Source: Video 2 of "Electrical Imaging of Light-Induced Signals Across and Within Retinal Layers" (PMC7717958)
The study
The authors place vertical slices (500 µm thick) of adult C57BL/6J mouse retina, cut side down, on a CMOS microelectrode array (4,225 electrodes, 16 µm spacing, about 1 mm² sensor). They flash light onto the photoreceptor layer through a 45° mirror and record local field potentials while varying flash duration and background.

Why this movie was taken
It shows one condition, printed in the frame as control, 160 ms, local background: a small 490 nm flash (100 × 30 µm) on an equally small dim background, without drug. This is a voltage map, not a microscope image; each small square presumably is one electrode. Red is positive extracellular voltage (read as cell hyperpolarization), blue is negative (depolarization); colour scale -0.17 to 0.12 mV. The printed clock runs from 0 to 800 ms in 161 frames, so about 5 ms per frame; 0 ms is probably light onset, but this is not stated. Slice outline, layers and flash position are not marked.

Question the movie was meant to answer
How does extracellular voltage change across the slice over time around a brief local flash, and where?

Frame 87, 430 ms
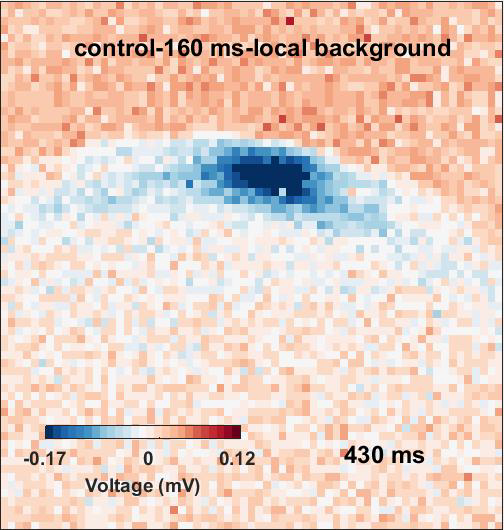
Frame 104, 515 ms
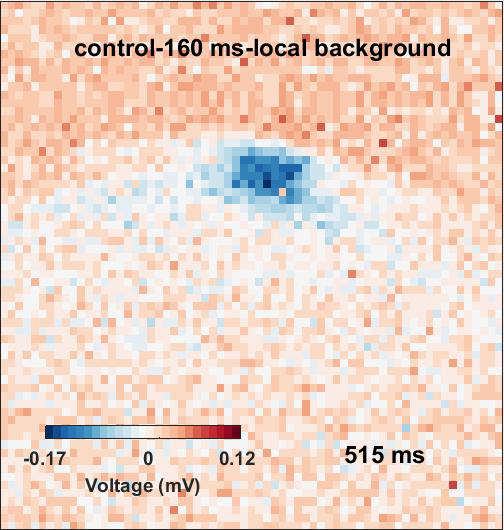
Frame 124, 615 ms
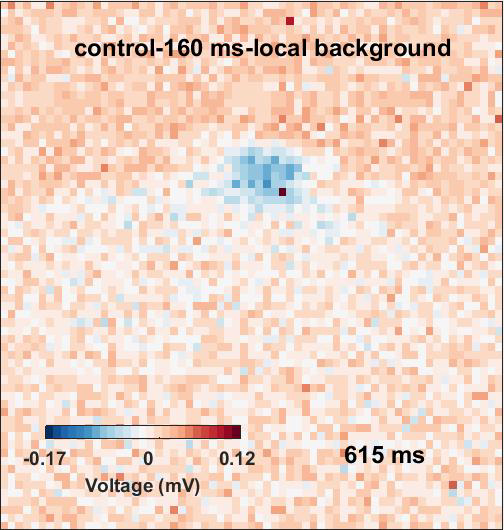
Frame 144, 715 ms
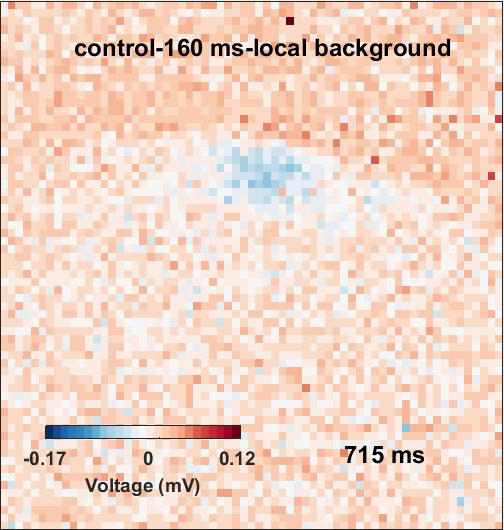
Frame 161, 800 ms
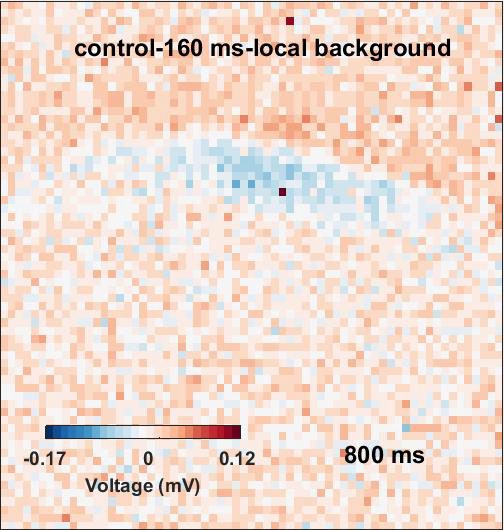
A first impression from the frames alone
A weak second negativity returns along the whole band, nearly evenly with distance, before the focus has recovered. Seen: flanks at rest around 615-660 ms turn negative again from about 700 ms and are still deepening at 800 ms. The focus stops decaying near -0.06 mV. The new negativity follows the retinal band, which argues against a common baseline drift, and it falls off less with distance than the rise of the first response did. Inference: it could be a slow AII-bipolar network rebound, an OFF-pathway response as rods recover their dark current, spontaneous activity, or filter undershoot. The background does not mention a late second phase.

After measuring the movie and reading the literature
A weak second wave follows the flash response
In one mouse retinal slice, after the electrical response to a 160-millisecond spot of light has died away, a much weaker signal of the same sign returns about 0.6 seconds after the flash on both sides of the spot, for a reason that these recordings cannot settle.

What cannot be tested comes first: there are no no-flash sweeps, single trials, drug movies or longer records, and the slice filter settings are not stated. The cause is therefore open.

When a small spot of light falls on this slice, the inner retina answers with a large negative voltage that spreads sideways and fades. The first reader saw a weak negativity return along the band. It is there. With colours turned back into microvolts and the off-slice level subtracted, 9 of 9 flank bins fall by 10-25 µV between about 600 and 800 ms, against an off-slice spread of about 2 µV. It begins nearer 600 than 700 ms and is still deepening at the end.

The finer claims hold less well. The wave is even on the left but drops 2.4-fold on the right. The focus still rises by about 11 µV before it levels. The turn is nearly simultaneous here, but in the global-background movie it comes earlier far from the spot. The wave is limited to the outer inner retina here, not there. Its size is not independent of the first response.

It recurs in 2 of 5 other movies: along the band with global background, and only at the focus after a 10 ms flash. The knockout local movie is unclear, because a decaying photoreceptor signal may produce the change. Knockout full field is unclear, and control full field goes the other way, its first response still recovering.

The paper itself gives a partial check. Figure 3E runs 200 ms beyond the movie and shows the same sag at one electrode after 4 of 6 flash durations, with troughs roughly 800-900 ms after onset. The turn before the sag moves later with longer flashes. Three global-background traces in Figure 3F sag, while the six others do not clearly do so, nor does Figure 2A. No text that I read mentions it. Figure 8, a scheme, and four supplement pages were not viewed because the call limit is used up.

I give about 45% to a flash-evoked slow after-wave of the inner retina and about 20% to an OFF-type response as photoreceptors recover. Spontaneous activity, an unrecorded light change, filtering (a steep filter can imitate part of it) and photoreceptor decay share most of the rest. An AII-bipolar rebound is only a candidate; the known rhythms of that network are much faster. What remains as new is small: the late sag, already plotted near the spot, also occupies both flanks in two movies that appear to come from one slice.

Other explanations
(1) OFF-pathway response as photoreceptors recover, about 20%. For: outer weighting in the main movie; the turn shifts later with flash duration in Figure 3E. Against: trough times in Figure 3E shift little; the layer restriction holds in 1 of 2 movies. No OFF-pathway blocker movie exists. (2) Residual spontaneous activity in a 12-sweep average, about 10%. For: no no-flash sweep. Against: similar timing in 3 movies and confinement to the focus with 10 ms. (3) Unrecorded light or background change at a fixed delay, about 8%. Figure 1 shows constant background between flashes; no photodiode trace. (4) Filter effect, about 7%. For: forward one-pole filters give late falls up to -15 µV and a 1 Hz two-pole filter gives -9. Against: one-pole overshoot stays positive (+1 to +26 µV at 760-800 ms in the model), whereas the flanks end near -16; undoing filters leaves the fall, though the 1 Hz two-pole inverse (-250 µV) is not physically credible. The full-field plateau to 800 ms argues against a 1 Hz filter, but that case was not simulated. Inner electrodes with a first response and no late fall argue against it in the main movie only. (5) Decay of photoreceptor-layer positivity, drift or smoothing, about 5%: likely contributes in knockout local and partly in global background; absent in the main movie, where photoreceptor-side change is +1.5 to -2.4 µV. About 5% is left unassigned.

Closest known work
PMC7717958 (opened): nearest known; the same data, with the sag near the stimulus already plotted in Figure 3E-F. Left as new: the presence of the late negativity along both flanks in two movies, and its absence from the flanks after 10 ms. PMC4758270 (opened, passages): review stating that suppressing photoreceptor input or bleaching can unmask rhythmic ganglion-cell activity in wild type, and AII-bipolar rhythms of 5-15 Hz in degenerated retina; same candidate network, but ongoing and much faster. PMC4969741 (opened, passages): mouse micro-ERG with ON and OFF components separated by drugs; the passages read do not describe a late second negativity. PMC4053359, PMC4709854, PMC10295796: search abstracts only, not opened; faster oscillations. Eight searches were made, so absence from print is a weak statement.

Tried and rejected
Withdrawn after rechecking: near-independence from first-response size (correlations and the 10 ms scaling speak against it); simultaneity as a general property (1 of 2 movies); locking to flash onset (the turn shifts with duration); the knockout local movie as a repeat or as evidence against Cx36 (photoreceptor-side decay contaminates it); restriction to outer layers as general (1 of 2). Rejected as the main cause: common drift and duplicated frames. Simple high-pass undershoot is unlikely but not excluded.

